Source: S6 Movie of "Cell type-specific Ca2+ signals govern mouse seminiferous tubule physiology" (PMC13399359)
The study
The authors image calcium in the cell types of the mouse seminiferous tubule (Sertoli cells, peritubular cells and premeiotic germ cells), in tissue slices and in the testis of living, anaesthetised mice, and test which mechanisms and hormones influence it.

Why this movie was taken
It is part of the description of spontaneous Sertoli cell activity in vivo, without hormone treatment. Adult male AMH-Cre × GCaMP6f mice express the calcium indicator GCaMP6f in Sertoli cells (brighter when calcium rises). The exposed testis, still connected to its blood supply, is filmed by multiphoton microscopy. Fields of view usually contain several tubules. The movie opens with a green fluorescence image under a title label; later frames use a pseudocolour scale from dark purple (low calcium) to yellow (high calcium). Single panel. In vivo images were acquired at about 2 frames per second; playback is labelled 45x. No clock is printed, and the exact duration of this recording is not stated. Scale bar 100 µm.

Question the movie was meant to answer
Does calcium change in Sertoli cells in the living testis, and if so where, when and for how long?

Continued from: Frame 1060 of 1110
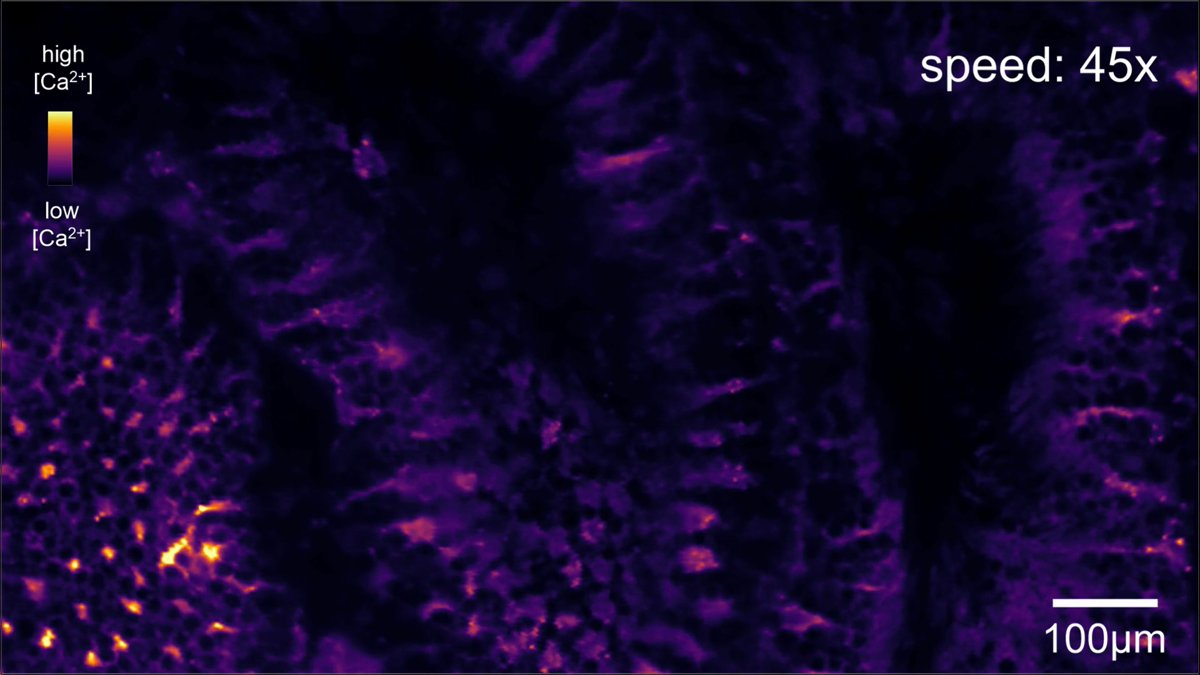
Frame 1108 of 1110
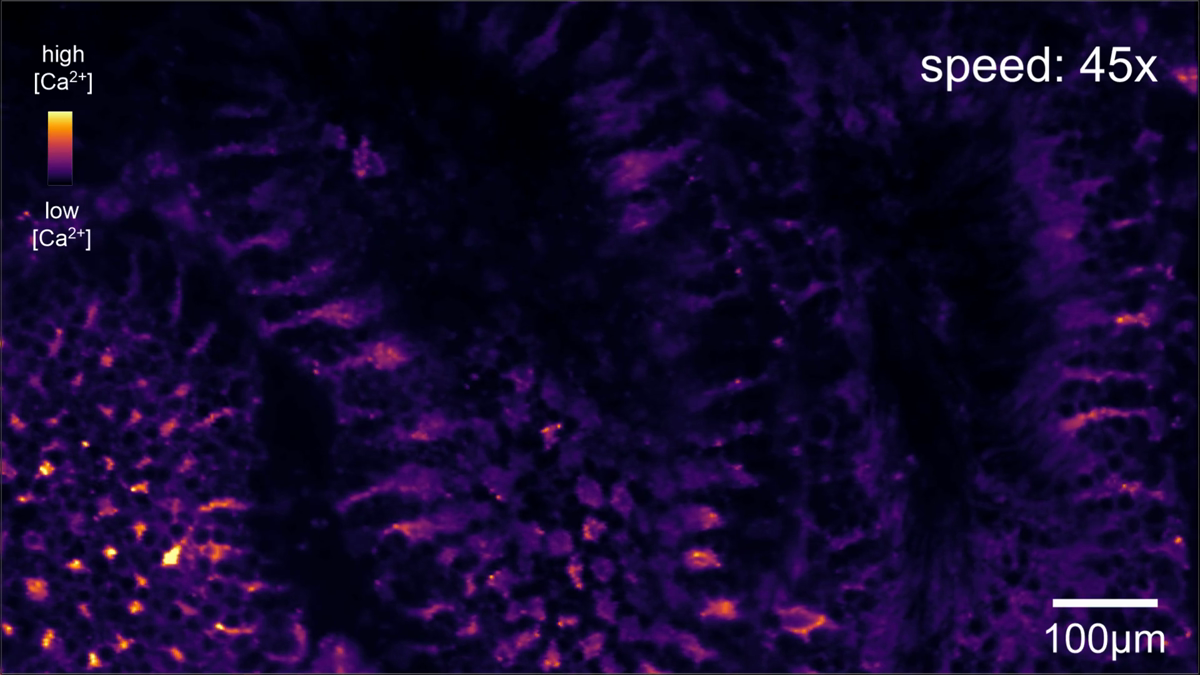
Sertoli cells end the movie in a mixed state: most bright profiles in the tubule without a lumen persist, while the branched cell loses signal along one limb early in the interval and keeps its compact part at the top of the scale. Neighbouring profiles and germ-cell gaps change little, so calcium is probably falling locally in that limb, though a thin process could also have left the plane.

In the middle tubule's far wall, a slender column fades quickly, then a broader luminal patch slowly brightens near the same place. With granules sharpening at its base and streaks filling part of the honeycomb tubule's lumen, this looks largely like a new section through the epithelium. Granules that had lost contrast regain it, yet the compact luminal cells stay dim, so their last loss was not merely a passing shift of focus. Late, two profiles lower in the far wall brighten slightly while nearby cells change less, so calcium may be rising again there.

Overall, persistent high calcium is best supported in scattered Sertoli cells of the tubule without a lumen, several of which keep nearly the same brightness for the whole live recording, although uneven indicator expression remains possible. The middle tubule's compact cells fit long but interrupted calcium elevations, with movement adding uncertainty.

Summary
Sertoli cells span the tubule wall from basement membrane to lumen, enclosing germ cells and forming the blood-testis barrier; calcium could regulate their junctions, cytoskeleton and secretion. The image is held until about frame 630, showing signal varying strongly between neighbouring cells. From frame 631, many processes brighten, at first within fixed outlines, and compact luminal cells in the middle tubule and scattered profiles in the tubule without a lumen stay high. Near frame 863, part of the honeycomb tubule's far wall jerks about 14 µm toward its lumen and recoils, probably a peritubular contraction. From about frame 885, signal falls where the middle and honeycomb tubules touch, then across both by 925, as the middle tubule's far wall slides about 10 µm. Signal recovers at 950–991 and falls again around 1045–1060. The tubule without a lumen retains most compact bright profiles to frame 1108, while one branched cell rises around 1051–1060 and later dims in one limb. With no clock, and assuming playback at 25–30 frames per second, each frame represents roughly 1.5–2 seconds, so live recording lasts about 12–14 minutes.

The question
Calcium very probably does change in Sertoli cells in the living testis, in individual cells and for minutes at a time. Several scattered profiles of the tubule without a lumen keep nearly the same brightness throughout the live recording, so their starts and ends are not captured. Compact luminal cells of the middle tubule are high from the first live frame until about 917 (7–9 minutes), low for a little over a minute, then high again for over two minutes from about 965 to 1055. They fade and return within nearly the same outlines while profiles in the lumen hold steady, which favours calcium over a changing section. The most local rise is in the branched cell around frames 1051–1060. Movement, greatest at 905–925, makes timing unreliable where outlines changed. Uneven GCaMP6f expression could mimic persistence in cells that never change, and nothing here identifies the calcium source.

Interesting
First, the middle and honeycomb tubules lose signal together around frames 885–925 and again near 1045–1060, largely sparing the compact cells of the third. The first loss follows a contraction-like jerk and accompanies tissue sliding; the second has little sideways movement. Calcium decline within a region, perhaps from a shared mechanical or vascular cue, is likelier than movement alone for cells that keep their outlines; confidence is moderate. A calcium-insensitive red marker in Sertoli cells, fast volume imaging and a peritubular calcium reporter would separate these.

Second, the branched cell keeps its compact part bright at frame 1108 after one limb dims. Calcium may be controlled separately within one Sertoli cell, perhaps beside particular germ cells. Confidence is low to moderate because a limb could leave the plane, or the two parts could be neighbouring cells. Sparse labelling, ratiometric volume imaging and germ-cell markers could test it.

Third, rounded, signal-bearing profiles fill the lower part of the middle tubule's lumen region in frames 925 and 1108. They may be apical Sertoli tips cut crosswise, or shed cytoplasm; confidence in either identity is low. Tracing them through a z-stack, with membrane and spermatid markers, would distinguish attached processes from free bodies.

